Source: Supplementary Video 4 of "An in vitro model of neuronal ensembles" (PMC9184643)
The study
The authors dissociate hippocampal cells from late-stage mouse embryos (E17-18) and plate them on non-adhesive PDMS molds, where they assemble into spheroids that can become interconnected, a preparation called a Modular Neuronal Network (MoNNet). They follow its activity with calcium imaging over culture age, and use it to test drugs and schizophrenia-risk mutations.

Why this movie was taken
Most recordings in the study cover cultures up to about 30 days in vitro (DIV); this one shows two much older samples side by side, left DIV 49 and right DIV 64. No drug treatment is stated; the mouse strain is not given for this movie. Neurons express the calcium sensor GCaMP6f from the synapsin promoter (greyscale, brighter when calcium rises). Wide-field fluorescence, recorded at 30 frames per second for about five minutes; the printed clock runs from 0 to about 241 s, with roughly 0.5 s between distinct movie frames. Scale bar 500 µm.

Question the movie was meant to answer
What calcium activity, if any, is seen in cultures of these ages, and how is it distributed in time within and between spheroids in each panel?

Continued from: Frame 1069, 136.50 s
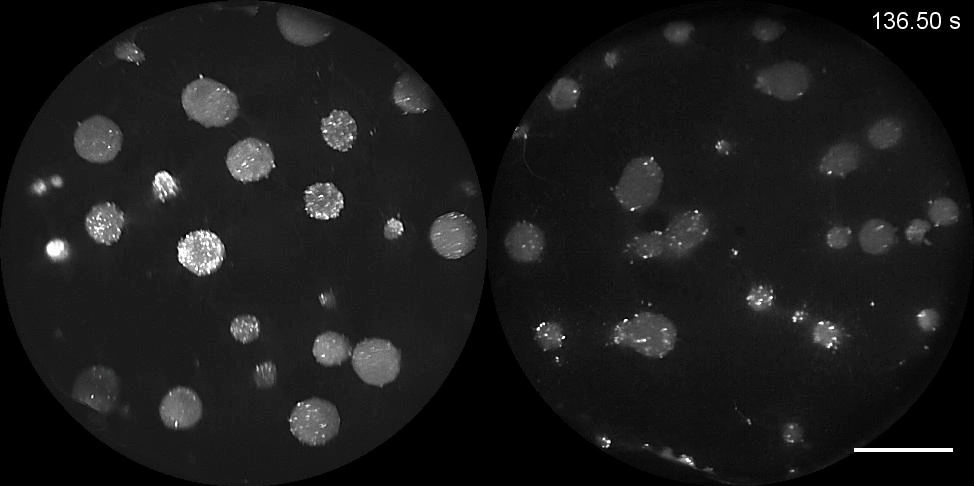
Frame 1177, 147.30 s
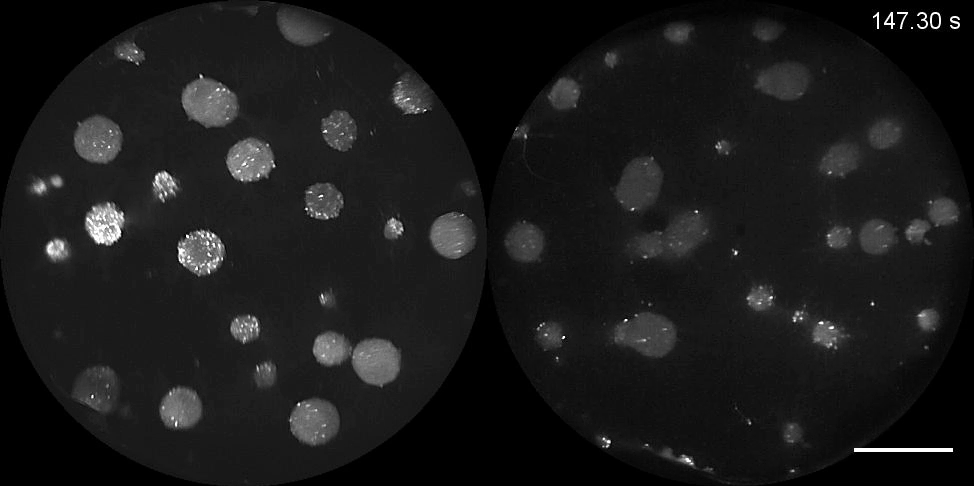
Two more DIV 49 spheroids burst, extending the serial pattern. Between 136.5 and 137.3 s, the spheroid between the central one and the small one bright at 136.5 s goes from scattered active somata to strong glow throughout, saturating soon after. Its neighbours were active first, so their input may have pushed its partly active neurons to threshold. Faint processes reaching toward the small upper neighbour suggest a route for coupling, though the glow around them may include scatter.

A dish-edge spheroid about 1.7 mm away ignites in the same 0.4 s. The large spheroids between them show no new burst, so a direct long axon or coincidence could explain the pairing. The edge member loses most of its glow between 141.7 and 143.7 s, while the other is still strongly raised at 147.3 s, again consistent with locally set termination. The central spheroid slowly dims to separate somata.

At DIV 64 residual somatic calcium falls in the pear-shaped, oval and bilobed spheroids. At 140.1 s the second group rises together by about 15-30%, but these three, which shared such events before their long train of pulses, hardly respond. Their synapses are probably still depressed, as after bursts in hippocampal microcultures (PMC4446271).

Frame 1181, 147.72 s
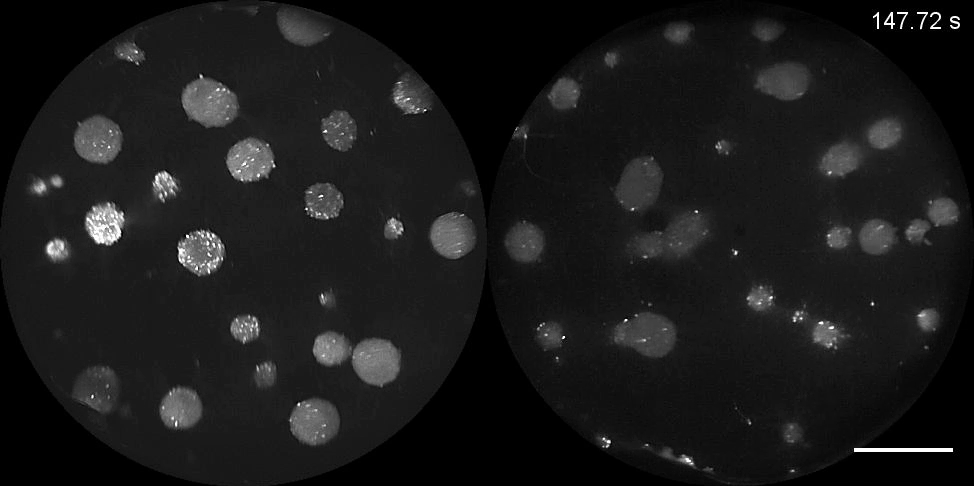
The second DIV 64 group fires another weak event about 8 s after its last. All six members rise within 0.4 s, by about 20-55%, most in two neighbouring spheroids about 270 µm apart. Those two gain diffuse glow across their bodies, while the bright somata on their surfaces change little. Many neurons in each are therefore probably recruited at once, rather than a few cells firing hard. The rise is modest compared with earlier bursts, so this could be the first moments of a full burst or a partial one. Joint onset again favours axonal coupling, but which spheroid leads is unresolved.

The group now seems to act as one unit with graded responses: all members receive the event and the pair amplifies it most. The oval, bilobed and pear-shaped spheroids rise by less than 5%, so they remain excluded since their long train of pulses. Because they stay dark while others brighten, a change in lighting cannot explain the rise.

At DIV 49 no new burst begins, and the spheroid that fired near 138 s remains strongly raised.

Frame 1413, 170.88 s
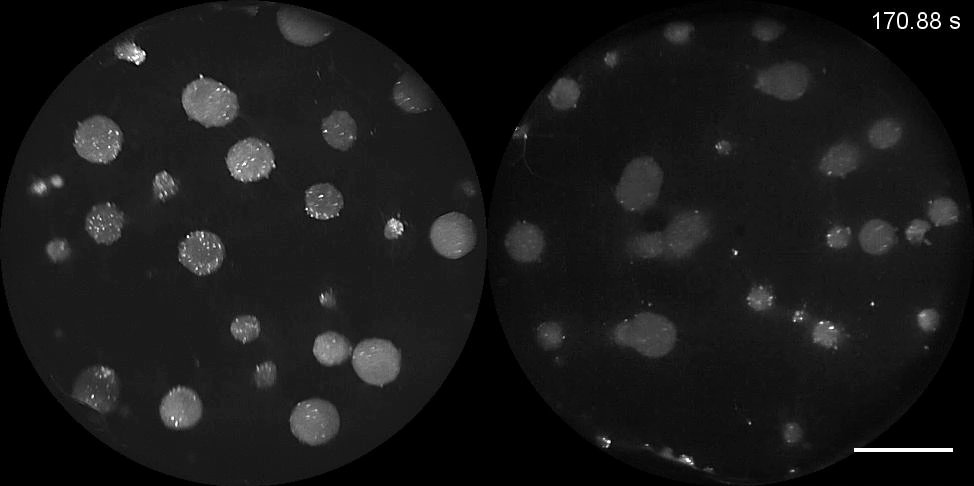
Most neurons at DIV 49 are recovering, and the return to rest is slow. The spheroid that fired near 138 s loses most of its shared glow between 147.7 and 155.3 s, then its somata dim one by one until about 167 s. That is far longer than GCaMP6f's own decay, so some neurons probably keep firing or clear calcium slowly. Its small lower neighbour fades alongside, and the dish-edge spheroid that fired with it is near rest by 155.3 s, well before it.

New activity is local. In two large upper spheroids individual somata brighten gradually, most at about 155-163 s, then partly dim without a burst. A small spheroid at the upper dish edge lights up on one side from 166.9 s. The central spheroid's somata dim to 166.9 s, then partly rebrighten, perhaps the start of another build-up.

At DIV 64 the event of 147.7 s fades within about 2 s without growing. The second group fires similar weak, joint events at 155.3, 161.5 and 169.3 s, each a rise of about 10-30%. Events 6-8 s apart suggest that a shared trigger recovers in seconds, while full bursts need longer. The oval, bilobed and pear-shaped spheroids still barely take part.

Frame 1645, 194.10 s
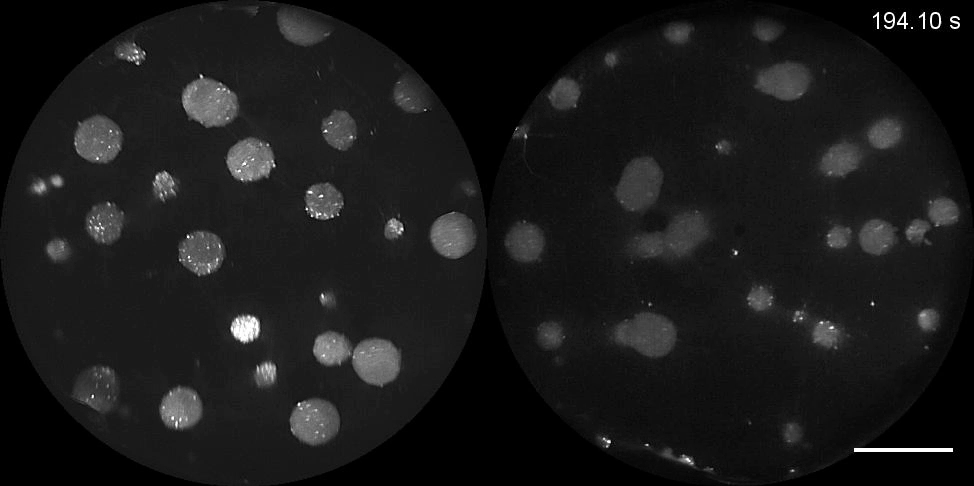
The small DIV 49 spheroid that led the build-up before the 66 s network burst fires again. It partly activates first: more of its somata brighten from about 174 to 190 s, then the whole body ignites between 192.5 and 193.3 s and is near saturation by 194.1 s. A small neighbour about 250 µm below brightens in the same 0.4 s step, plausibly through unseen axons. The central spheroid does not join. Its somata dim to about 186 s, so the rebrightening at 170.9 s led to no burst here. Partial activity therefore does not guarantee ignition, perhaps because excitation stays below threshold or inhibition holds it back.

Other small spheroids activate briefly. One fires near 183 s, the same that fired near 85 s, and its large edge neighbour again stays at rest; another follows at 184 s. The small one at the upper dish edge fires at 177 and 188 s, after 167 s, suggesting a slow local rhythm.

At DIV 64, the second group keeps firing weak joint events, at 173, 176, 180, 182.5, 187.7 and 194.1 s. The last, a rise of about 20-65%, is strongest in the pair that stood out at 147.7 s. Its repeated lead in size supports stable local coupling.

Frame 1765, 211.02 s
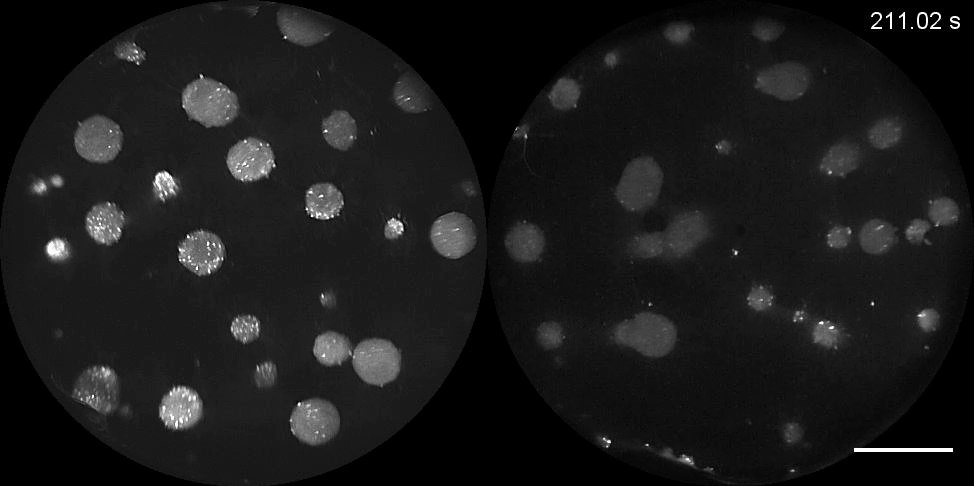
The DIV 49 pair that burst together at about 92 s does so again, about 107 s later, which makes stable coupling likelier than coincidence. Between 198.5 and 198.9 s the edge spheroid and its lower partner, about 430 µm apart, both ignite. The lower partner again activates partly first, its somata brightening gradually from about 186 s, though less than before the 92 s burst. The repeat supports gradual recruitment of one member as the route to joint ignition. A small spheroid about 730 µm up the dish edge fires in the same 0.4 s, perhaps through a longer axon. By 211 s the edge member is back to scattered somata while the other two stay raised, so the lower partner again outlasts it.

The small spheroid lit at 194 s and its neighbour dim gradually. A small spheroid above the central one lights up from about 206 s, and somata brighten by 211 s in the large one about 350 µm from it, which fired at 137 s.

At DIV 64 the second group fires its strongest joint event since 126 s at about 203 s. The pair more than doubles its signal, while the top spheroid and the lower members rise by about 35-60%, again a graded response of the whole group.

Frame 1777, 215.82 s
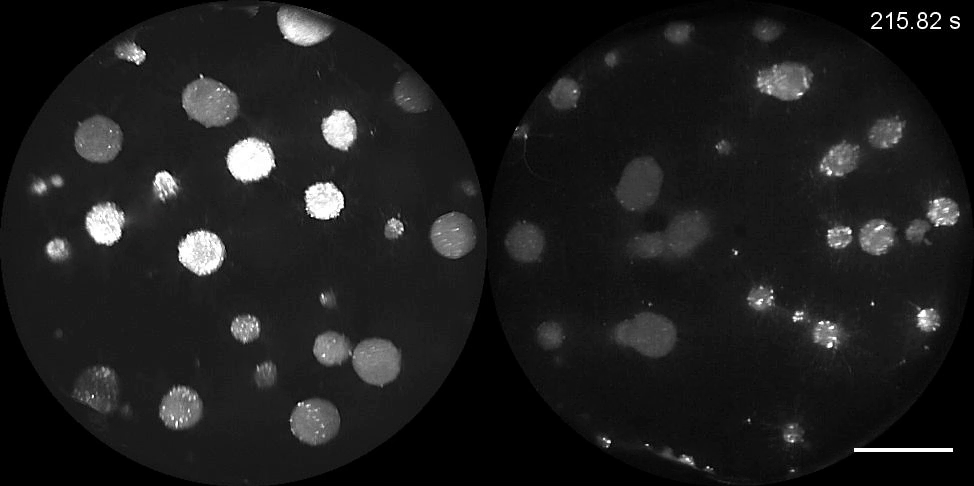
The second DIV 64 group is recruited fully again after about 90 s of weak, joint events. Between 211.0 and 212.6 s, two upper and three lower spheroids brighten strongly, together with a small one at the dish edge farther down. The top spheroid, about 490 µm from its nearest partner, rises only partly at first and peaks near 214.3 s as the others fade, so it probably follows, needing accumulated input to ignite. The small spheroid among them again stays dim, so it is probably poorly connected or unhealthy. Somata and radiating neurites also brighten in the nearby row of small spheroids. The pear-shaped, oval and bilobed spheroids stay near rest, although they rose clearly with this group at 44 s. Their long train of pulses at 113-133 s may have left their synapses depressed, or their input may be lost.

At DIV 49, activity spreads in two steps. Two spheroids about 1.1 mm apart glow throughout by 212.6 s. The central spheroid, two upper ones and a dish-edge one ignite only between 214.3 and 215.8 s. Unlike the near-simultaneous 66 s burst, this delay suggests slow recruitment to threshold, though independent firing remains possible.

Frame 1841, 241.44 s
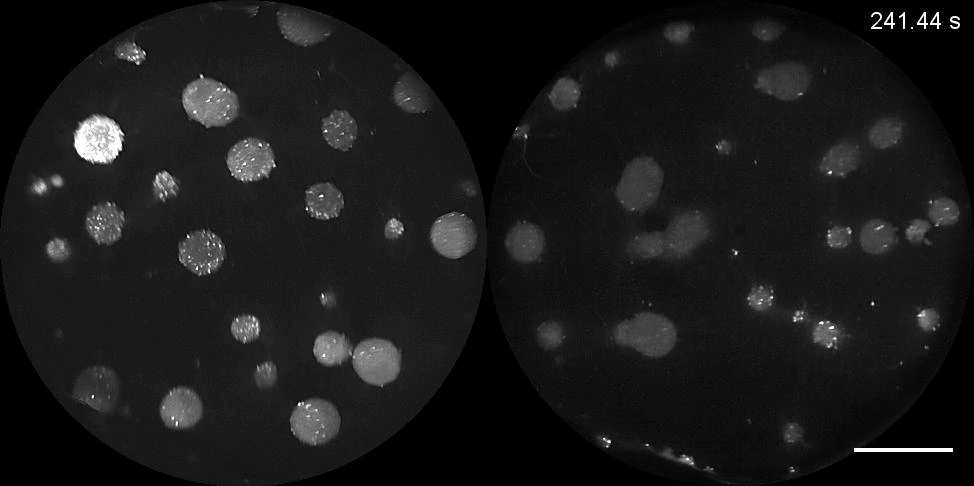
Both cultures keep firing in alternating subsets to the end of the record. At DIV 49, the burst winds down at locally different rates: the central spheroid shows separate somata by 220.6 s, while an upper one about 520 µm away stays near saturation until about 224 s. A large spheroid that sat out that burst gains slight glow by 228.7 s and is saturated by 233.5 s. A small one about 590 µm away brightens in the same interval, and another about 400 µm away rises too, so shared axonal input is plausible. The small partner dims within seconds, but the large one is still raised at 241.4 s.

At DIV 64, the top spheroid fires further pulses at 217.4 and 222.2 s while the rest of its group mostly fades. Five members of the group fire again by 233.5 s, about 20 s after their last burst, and fade in seconds; the top spheroid now rises only weakly, perhaps still refractory, so its full recruitment is optional. The pear-shaped, oval and bilobed spheroids stay near rest, now for over 100 s, a far longer pause than after their earlier, shorter bursts. Network activity thus persists in both samples, with membership set by local excitability.

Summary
Dissociated hippocampal neurons have rewired into spheroids that each act as a recurrent circuit. GCaMP6f reports piecemeal activity in individual somata, bursts in which most of a spheroid glows, and, at DIV 64, brief weak rises shared by many spheroids. Bursts probably arise through recurrent glutamatergic excitation and end through synaptic depression, potassium currents or inhibition, none tested here.

At DIV 64, the pear-shaped spheroid and two neighbours burst at 14 s, and a second group of six at 24 and 44 s. The pear-shaped one burst again at 47, 67 and 79 s, each time with a second pulse. In between, at intervals of about 2-12 s, nearly all active spheroids rose together by about 10-45% within 0.4 s. At 113 s an oval spheroid burst and a bilobed one and the pear-shaped one joined a train of in-phase pulses every 1.2-1.6 s until about 132 s. These three then stayed almost silent, while the second group kept firing weak joint events and burst fully at 212 and 233 s.

At DIV 49, successive sets fired from about 38 s. A network over 1 mm wide ignited at 66 s, after two members had been partly active since about 60 s. A neighbouring pair burst at 92 and 199 s. Further subsets fired at 115-137 s, 193 s and 212-216 s, and one large spheroid was still strongly raised at 241 s. Two small spheroids repeated roughly every 10-12 s for much of the time. Links were inferred mainly from timing, as few processes were visible.

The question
The movie answers this largely. Both cultures are clearly active, but activity is distributed differently. At DIV 49, bursts last about 8-15 s at half height and recruit changing subsets, together within 0.4 s or over seconds; no event recruits the whole culture. At DIV 64, single bursts last about 1.5-4 s, and many weak events recruit almost every active spheroid while full bursts involve subsets. Compare 65.70 s with 66.1-67.32 s, then 92.10, 147.72 and 241.44 s at DIV 49; at DIV 64, see 24.00, 44.1, 59.7, 78.5-78.90, 113.28-132 and 212.6 s. Scattered light or lamp flicker is unlikely for the weak events: one small spheroid in the second group stays dim throughout, and three others drop out after the pulse train. In the study's movie of isolated spheroids, no frame showed half of the spheroids rising together. One sample per age cannot show an age effect. Sampling of 0.4-1.6 s leaves leaders and causal direction unresolved.

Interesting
First, weak shared events and strong local bursts coexist at DIV 64. At 66.9 s and 78.5 s the whole culture rises, then only one or two spheroids go on to burst. Coupling may be culture-wide while amplification depends on local excitability. I am confident of the pattern, less so of the cause. Cutting processes between groups, or stimulating one spheroid while imaging faster, would test it.

Second, the long pulse train is followed by over 100 s of near-silence in its three main members, although the second group stays active. Vesicle depletion, which makes hippocampal microcultures refractory after bursts (PMC4446271), could contribute, though this pause is long; damage or lost input are alternatives. Confidence in the cause is low. Longer recording, and electrical stimulation of the silent spheroids, would separate these.

Third, at DIV 49 spheroids that ignite together stop separately (66-76 s), and somatic activity builds up before the 66, 92, 193 and 199 s bursts, but the central spheroid's rebrightening at 170.9 s led to no burst. Onset may be shared through axons and approached gradually, while termination is local. Slow calcium clearance could mimic sustained firing, so simultaneous electrode recording, and silencing the early-active neurons, would help.

